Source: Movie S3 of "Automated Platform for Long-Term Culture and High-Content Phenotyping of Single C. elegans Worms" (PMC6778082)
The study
The authors build a transparent microfluidic chip with 8 lanes of 6 growth chambers, meant to hold one C. elegans each from embryo to adult, and film the animals under different drug doses.

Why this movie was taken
It documents the loading step. Wild-type (N2) embryos, obtained by bleaching gravid adults, are carried in S-medium to an embryo pocket in front of each chamber; a short, strong pulse of S-medium is then applied to all chambers of a lane at once. This movie is filmed after such a pulse, before bacteria or drug are added. Brightfield, 10x objective, no fluorescent marker. The field changes between chamber regions during the movie. Each chamber is square, with rows of filter structures on two opposite sides; one side also has the embryo pocket in the middle. White circles are drawn on some frames; the small red, yellow and green marks are not explained. Shown in real time; no clock is printed and the frame interval is not given. Scale bar 300 µm.

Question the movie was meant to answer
After the pulse, what does each growth chamber contain, and where in the chamber is it?

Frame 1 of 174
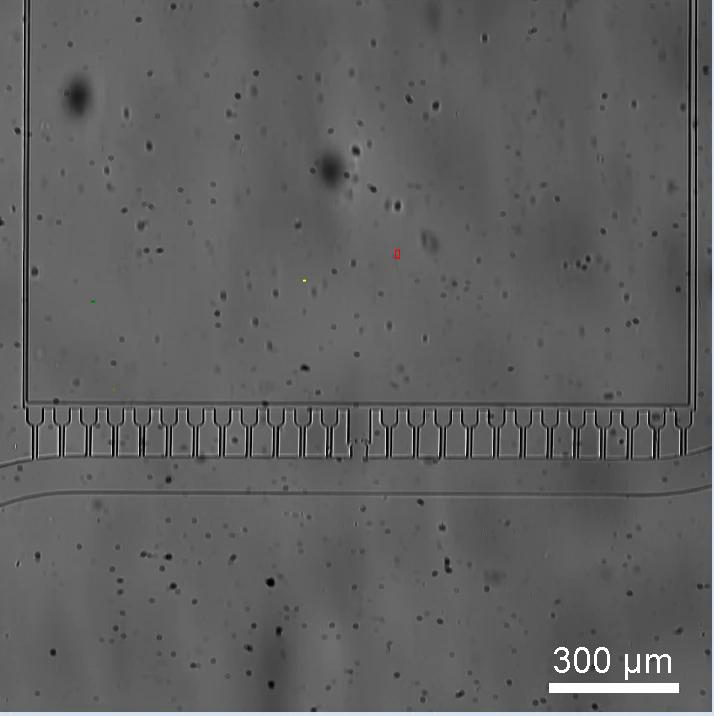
The system is a single C. elegans embryo about to begin life alone in a growth chamber. Bleaching dissolves the mother but spares the embryo, whose tough, chitin-containing eggshell and inner permeability barrier protect it; hypochlorite strips only the outermost vitelline layer (PMC5603424). Inside, the embryo runs on maternal yolk, so it can develop and hatch in plain S-medium; in other work, larvae hatched without food arrest at L1 until bacteria arrive (PMC3435313). Flow holds each embryo in the pocket, then a pulse of medium should push it into the chamber, while the filters pass liquid and later bacteria but retain the animal. The movie tests whether each chamber receives one embryo, and where it comes to rest.

Here the pocket, the gap midway along the filter row beside the supply channel, holds no embryo, consistent with release after the pulse: the paper's companion movie of the same lane shows an egg waiting in this pocket beforehand. Part of the chamber lies outside the field, so the egg's resting place is not yet known. A faint, blurred oval near the middle, roughly 50 µm long, is egg-sized, but the companion movie shows it in the same spot while the egg was still in the pocket, so it is probably out-of-focus dirt. Most dark specks are too small to be eggs and may lie in the optics. No hatched larva is visible, and a single frame cannot show movement or viability.

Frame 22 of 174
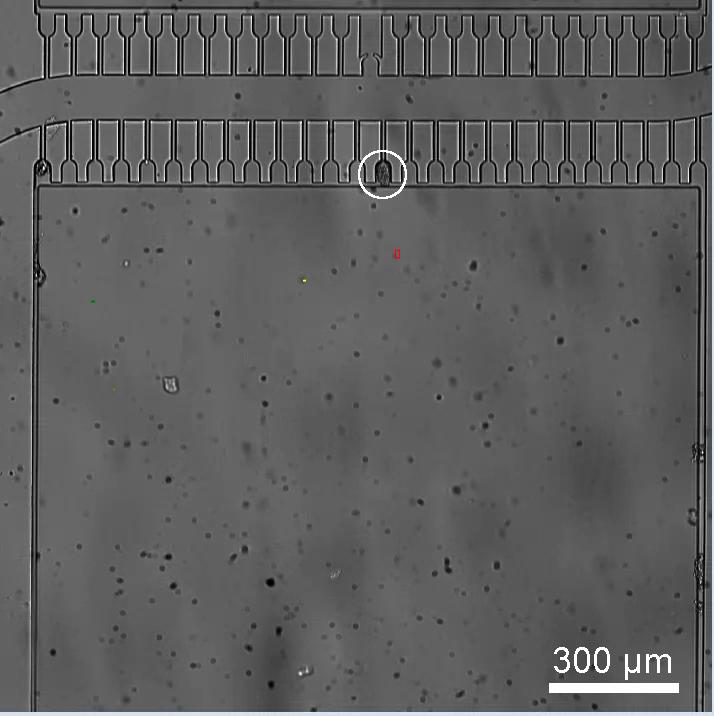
The pulse has carried two embryos right across their chambers, from the pocket side into the outlet filters opposite. The first lies well off the midline, about 210 µm to one side of its pocket's axis. The field then moves to the neighbouring chamber, where the embryo circled now sits only about 30 µm from that axis. In each case one dark, granular body about 30 to 35 by 55 µm, the size of a C. elegans egg, fills the wide mouth of a filter slot with its long axis along it. Liquid probably kept draining through the slot's narrow neck, which the egg did not pass, so flow turned the egg end-on and pressed it in place. The first embryo stays in its slot while in view, and neither shows hatching; viability cannot be judged.

The irregular fragments in the second chamber and along its walls may be remains of bleached mothers. The paper's companion movie of the same lane shows them there before its pulse, so they did not arrive with the embryo.

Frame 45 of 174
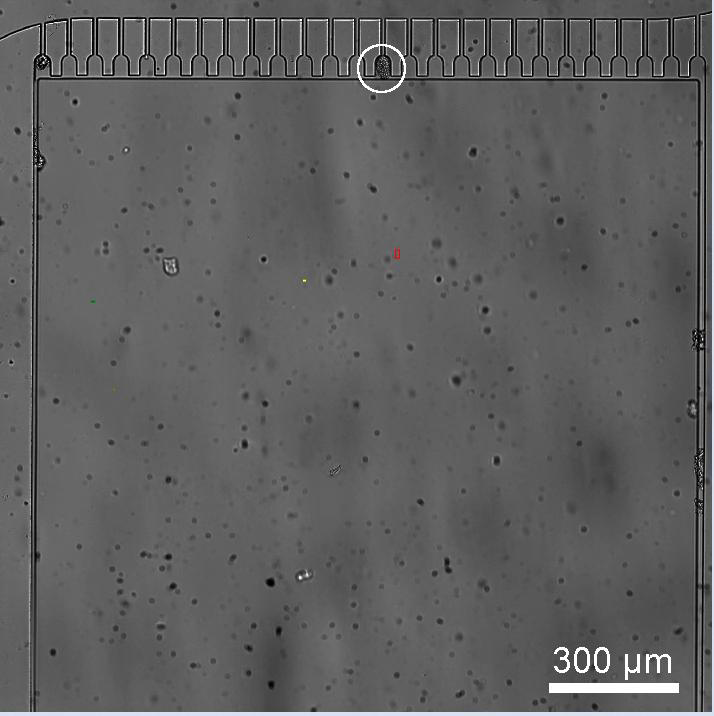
The embryo stays wedged in its outlet filter slot, as expected once the pulse is over and a non-motile egg has no means of leaving. It keeps the same slot, end-on orientation and compact granular outline while the field moves across it and then holds still. Nearly all of its chamber is now in view, with only the pocket-side edge missing, and no other clear egg or larva appears. A smaller, rounder dark body sits in the corner slot, but in the paper's companion movie of this lane it is already there while the embryo still waits in the pocket. It therefore was not delivered by that pulse and is probably debris, which supports one newly delivered embryo in this chamber. The neighbouring chamber's pocket also appears empty, consistent with release there too.

Nothing drifts toward the filter relative to the chamber walls, so strong flow has probably subsided. Many dark specks do not shift with the chamber, which places them in the optics. No movement is clear inside the egg at this magnification, so its viability remains open.

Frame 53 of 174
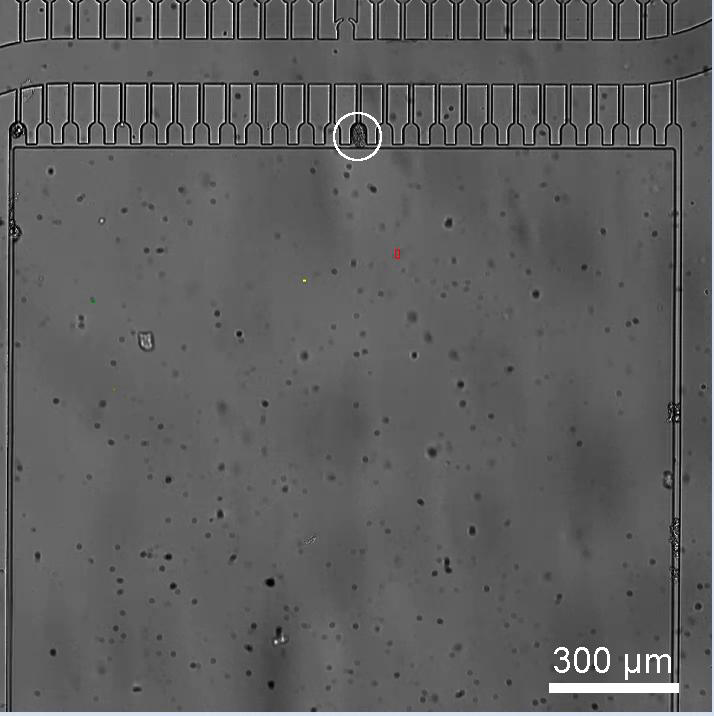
The embryo remains lodged in the same outlet filter slot: it keeps its place against the neighbouring slots, its end-on orientation and its granular outline while the field shifts toward the next chamber. No hatching or escape is visible. The egg cannot move itself, so its position still records where the pulse left it. Loose fragments in the chamber show no shared drift toward the filters, which agrees with flow being weak or stopped. The round body in the corner slot also stays put, as expected for old debris lodged there before the embryo was released.

The channel beyond this filter row is now in view with the next chamber's pocket on its far side, so one channel probably drains this chamber and supplies the next. No egg is visible in the channel, which fits the filter having held the embryo back, and none shows in the visible part of that pocket, though its inner end is cut off.

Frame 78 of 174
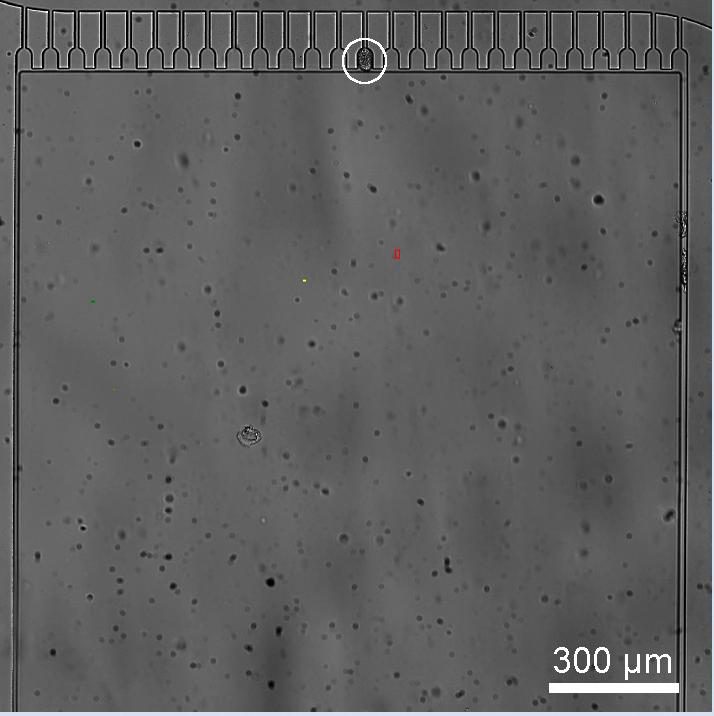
The pulse has delivered a third embryo across its own chamber to the outlet filter, almost directly opposite its pocket. This circled body is granular, egg-sized and end-on in a slot mouth, like the two before it. The second embryo was still wedged in its slot when the field moved on, so this is a different animal. The third chamber's pocket came fully into view on the way and held no egg, settling the uncertainty about its inner end.

Two of three embryos now lie within about 40 µm of their pockets' axes, so each was probably carried by a jet running straight from the pocket, with the first one deflected sideways.

A rounded, translucent body with a granular core, about 50 µm across, lies in mid-chamber. It could be a bleach-damaged egg or maternal debris. The paper's companion movie of this lane shows it lying loose in this chamber while the embryo still waits in the pocket, so that pulse did not bring it in. It keeps its place in the chamber, so flow is weak. Neither it nor the embryo shows hatching or clear movement.

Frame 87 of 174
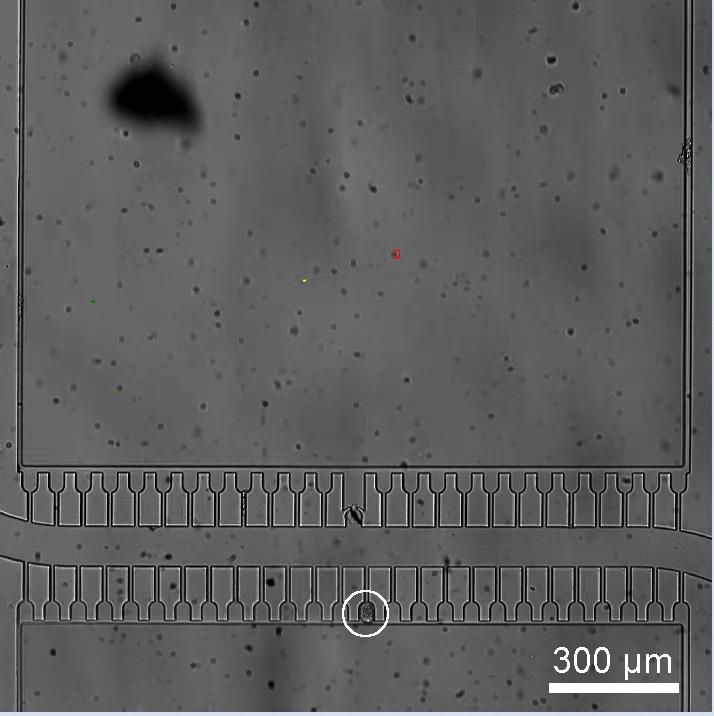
The third embryo stays wedged in its filter slot while the field moves to a fourth chamber, still end-on and granular, with no sign of hatching. The translucent body in its chamber kept a fixed distance from that embryo until it left view, so little flow remains to carry even loose material.

The fourth chamber breaks the pattern of empty pockets. A dark, angular body, about 40 µm long, sits in the narrow end of its pocket next to the channel and does not move. It lacks the smooth oval outline and granular texture of the delivered eggs, so it is probably a maternal fragment caught where an embryo would be held. In the paper's companion movie of the same lane, this pocket instead held a round, granular body about an egg's width across, which stayed behind when the other chambers' embryos were pushed out. The angular body is therefore probably a later arrival, and the round one has probably moved on, although a deformed egg cannot be excluded. The outlet filter is not yet in view to show where it went.

No egg or larva is clear in the visible part of this chamber. The large blurred mass there moves with the chip but lies out of focus, so it is probably dirt on the chip's surface, and it could hide something small beneath it.

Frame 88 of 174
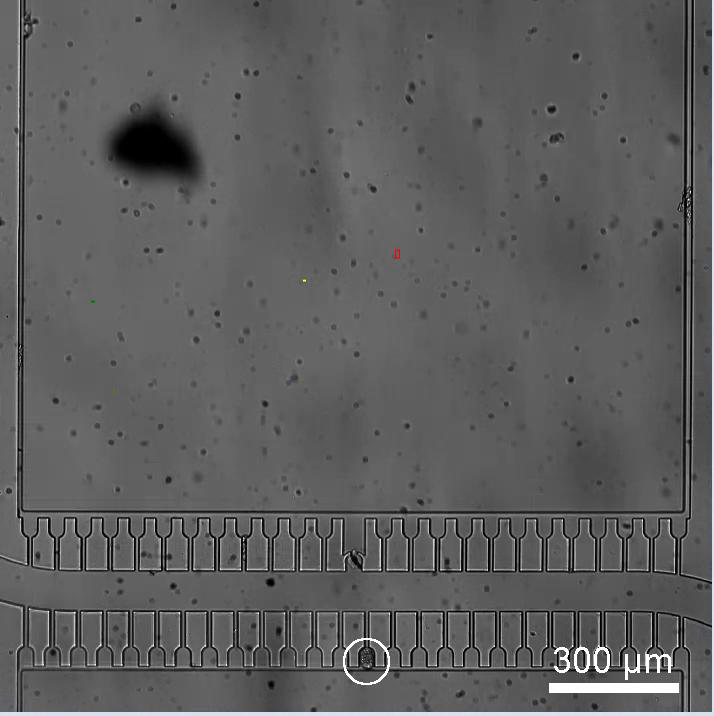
The third embryo is still held in its filter slot, and the body in the fourth chamber's pocket has not been released. Over this single step the field advances only about 100 µm into the fourth chamber. The embryo, the pocket fragment and the clumps on the side walls all shift essentially together with the chip, so none of them visibly moved within it. The embryo's end-on position and granular outline are unchanged, with no hatching. Two small bodies lying free in the fourth chamber also keep their places, so any remaining flow is too weak to displace them visibly over this interval.

The newly exposed strip shows no clear egg or larva, only a small irregular clump by one side wall, probably debris. If this chamber received an embryo, the earlier animals suggest it lies in the outlet filter, still out of view. The fragment in the pocket does not tell us whether an embryo passed before it.

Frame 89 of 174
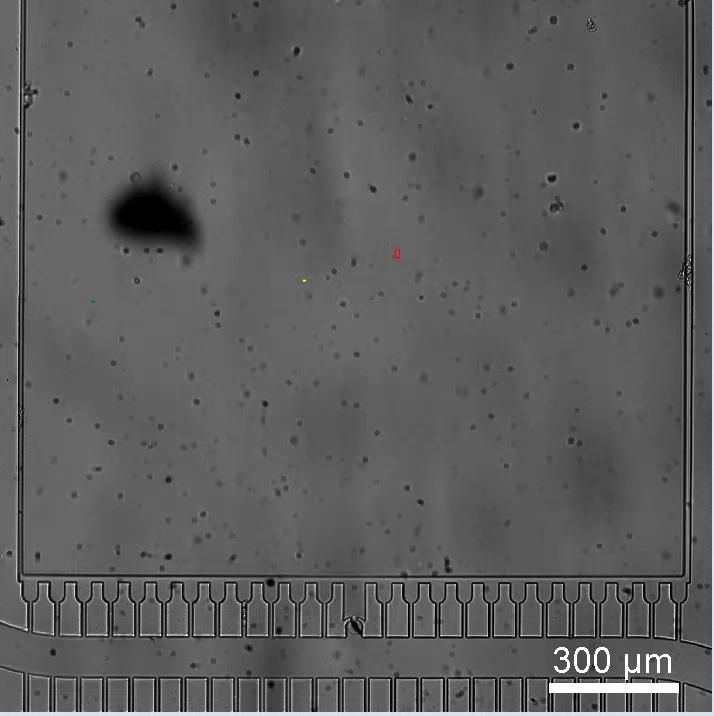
No embryo visibly moves within its chamber over this step. The field travels about 150 µm further into the fourth chamber, so the third embryo drops out of view in its filter slot because the field moved, not because it was released. The angular body in the fourth pocket, the clumps on the side walls and the two small bodies lying free all shift by the same distance, to within a few micrometres. Flow therefore remains too weak to carry loose material, and an egg pressed into a slot would probably stay there too.

The newly exposed part of the chamber holds one crinkled body, roughly 20 to 30 µm across. It is smaller and less regular than the delivered eggs, so it is probably a maternal fragment. No clear egg or larva appears. If the chamber is square, about 200 µm remains hidden, including the mouths of the outlet slots, where the other three embryos came to rest. Whether this chamber received an embryo is still undecided.

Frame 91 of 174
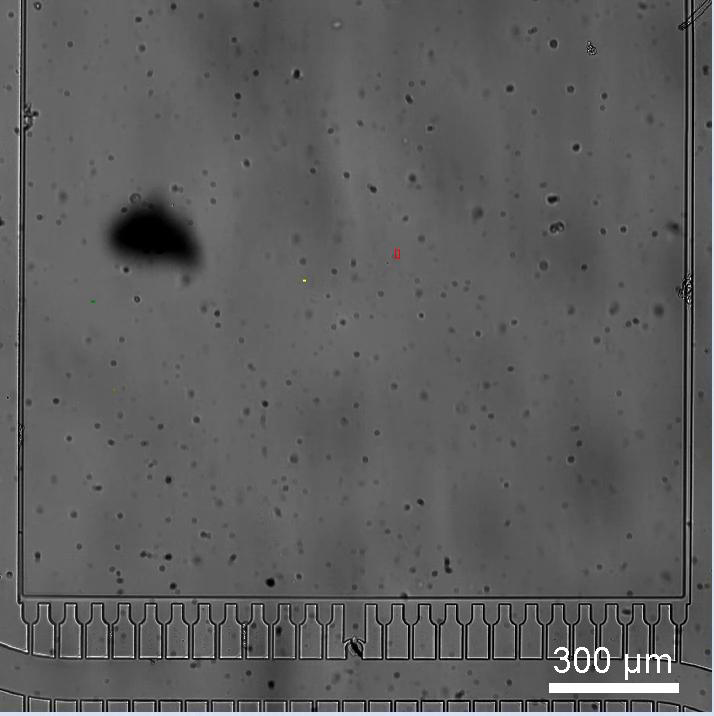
The fourth chamber still shows no confirmed embryo. The angular body stays caught at the channel end of its pocket, and the two free bodies and the wall clumps keep their places to within a few micrometres as the field advances about 50 µm. Flow remains too weak to release or carry anything visibly.

The newly exposed strip adds two objects. A pale oval only about 20 µm long is too small for an intact egg and is probably debris. A slender, double-edged strand about 15 µm wide enters beside the side wall. Its width would suit an L1 larva, but it appears to cross the wall, which a larva inside the chamber could not do, and it lacks visible internal anatomy. It is more likely a fibre or empty cuticle, probably in another plane, although its far end is cut off.

If the chamber is square, about 150 µm remains hidden, including the outlet slots, so delivery here is still undecided.

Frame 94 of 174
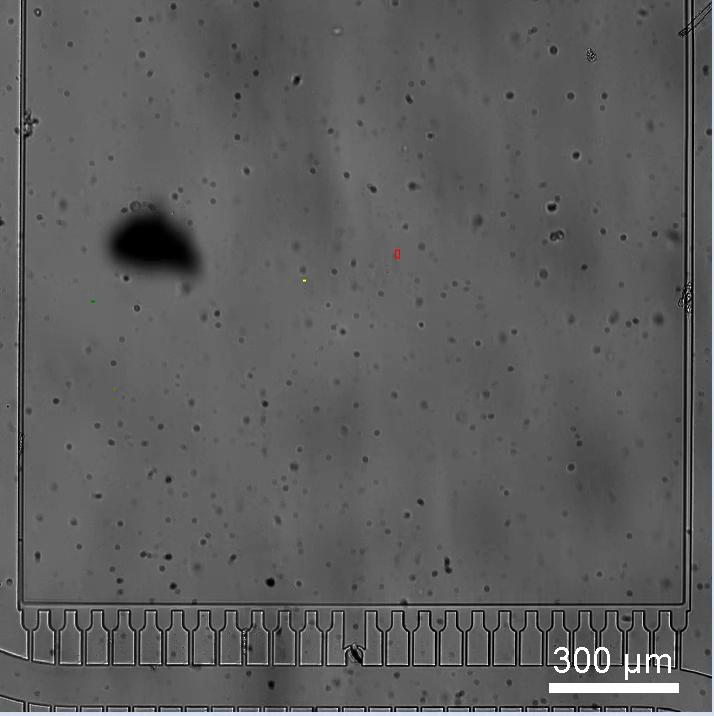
The fourth chamber stays quiet, and whether it received an embryo is still undecided. Its pocket body, wall clumps and loose bodies all shift together with the chip as the field advances by only about 15 to 20 µm, so nothing has visibly been released or carried toward the outlet. This again fits weak or stopped flow after the pulse.

The slender strand beside the side wall also keeps its place, angle and nearly straight shape, still crossing the wall line. In other work, L1 larvae in liquid usually thrash with repeated body bends, so the lack of bending adds modest support for a fibre or empty cuticle, although a dead or quiescent larva would also be still and the elapsed time is unknown.

The newly exposed strip shows no clear egg or larva. If the chamber is square, roughly 140 µm is still hidden, including the outlet slots where a delivered embryo would be expected.

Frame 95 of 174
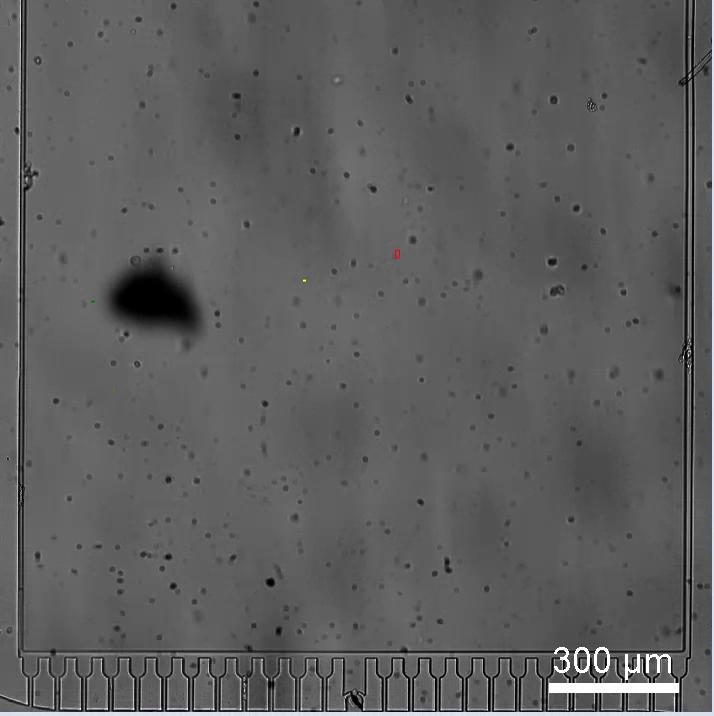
The fourth chamber's contents remain at rest, and an embryo has still not been found in it. The field advances about 110 to 130 µm, and the two loose bodies shift by the same amount as the wall clump beside them. The crinkled fragment likewise keeps step with the strand near its level. Shifts differ slightly between levels, but walls and loose bodies differ alike, so this is probably field motion during image capture rather than flow. The pocket body also stays caught.

The strand still crosses the side wall, straight and at the same angle, with most of its visible length outside the chamber. This strengthens the case for a fibre or empty cuticle over a larva living inside.

If the chamber is square, nearly all its open floor has now been surveyed, with only about 30 µm hidden before the outlet filter. No clear egg or larva appears in the new strip. A delivered embryo would therefore most likely be in an outlet slot, unless the out-of-focus mass hides it; an empty chamber also remains possible.

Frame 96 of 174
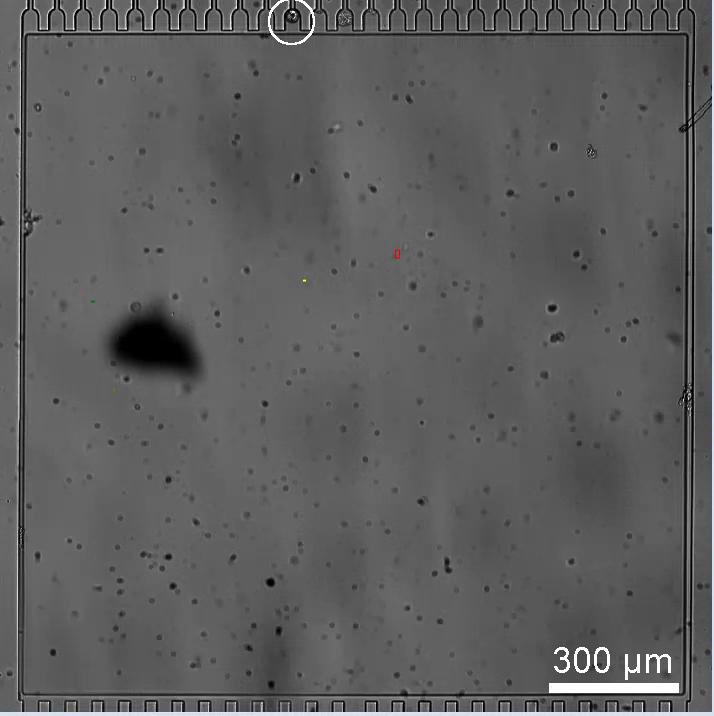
The fourth chamber probably did receive an embryo, and a pulse carried it across to the outlet filter like the other three. The last hidden strip is now in view, and a dark, compact body is lodged in a slot, inside a circle like those drawn around earlier embryos. Only about 25 to 30 µm is clearly visible, matching an egg's width rather than its length, so it may be tilted or seen end-on. It also resembles the round body that the paper's companion movie shows in this chamber's pocket, still there after the other embryos had left, while this slot was empty. A further pulse between the two films probably released it. It lies about 150 µm to one side of the pocket's axis, so the jet probably did not run perfectly straight.

A paler, granular body about 35 µm across occupies another slot two places away, closer to that axis. The companion movie shows it in the same slot before its pulse, so it is not a second embryo from this loading and is probably maternal debris or an old damaged egg.

Loose bodies and wall clumps shift together as the field advances about 105 µm, so flow is still weak. The open floor shows no clear larva, though the blurred mass could hide something.

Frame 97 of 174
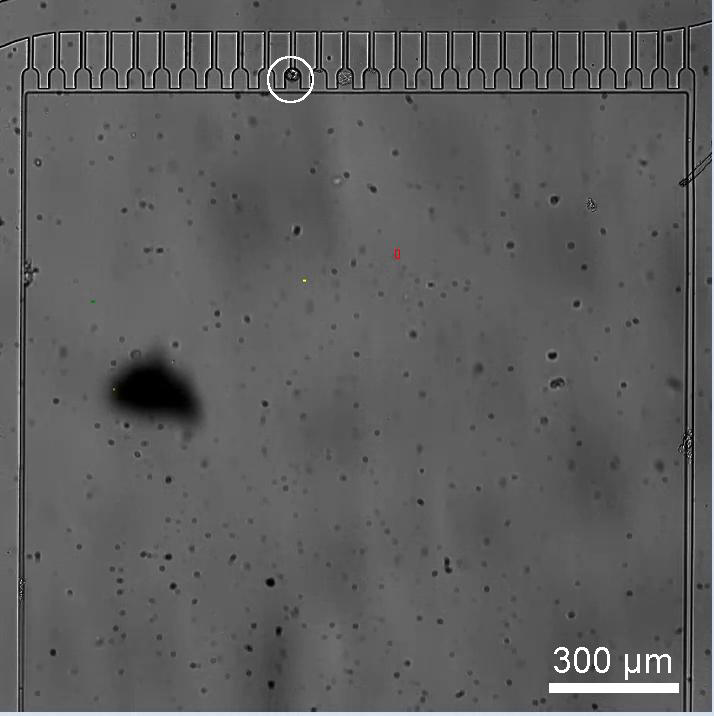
The fourth chamber's candidate embryo stays trapped at the inner end of its outlet slot, where the wide mouth closes into a neck. The field advances by roughly 105 to 135 µm and exposes the full depth of the filter. The body moves with the slot around it, so it has neither slipped through nor been washed back. Its whole outline is now clear of the field's edge and still looks round, about 30 µm across. The missing length was therefore not cut off: it is probably an egg standing on end, since an egg measures about 50 by 30 by 30 µm (PMC9448323), although a rounded fragment of that width would look similar.

The paler granular body two slots away is equally fixed; having been there before the pulse, it does not make this a double delivery. No other slot holds a clear egg-sized body, and none is visible in the newly exposed part of the channel beyond, which fits retention by the filter. Loose bodies again shift much as the nearby walls do, so flow remains weak. No hatching is visible.

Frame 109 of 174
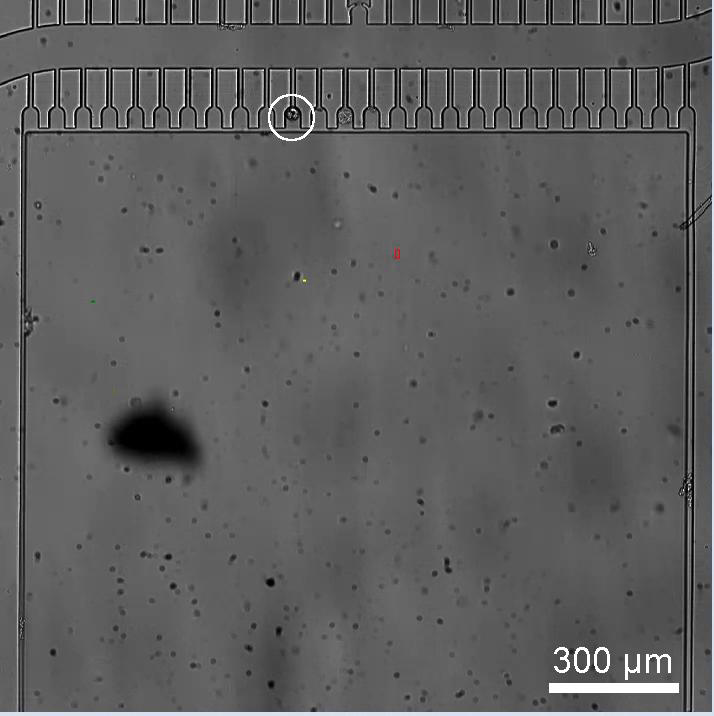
The fourth chamber's candidate is probably a living embryo seen end-on. While the field holds still for most of this interval, bright patches inside the round body shift and change shape, yet its outline stays fixed in the slot and the paler granular body two slots away does not change. The companion movie shows similar internal change in the round body when it was still in the pocket. In other work, C. elegans embryos begin muscle contractions about 430 minutes after fertilization and then move inside the shell until hatching (PMC9448323), so this one may be late in development. Slight passive rocking is a weaker alternative, because loose bodies on the open floor do not drift and flow has probably all but stopped. The strand crossing the side wall never bends, further favouring a fibre or empty cuticle. No hatching is visible.

The field then advances roughly 90 to 105 µm, exposing the channel and the start of a fifth chamber. No escaped egg is visible in the channel. Small irregular clumps lie against the fifth chamber's inlet filter, probably maternal debris caught on its channel side. The channel end of its pocket holds no obvious egg, but the rest is out of view.

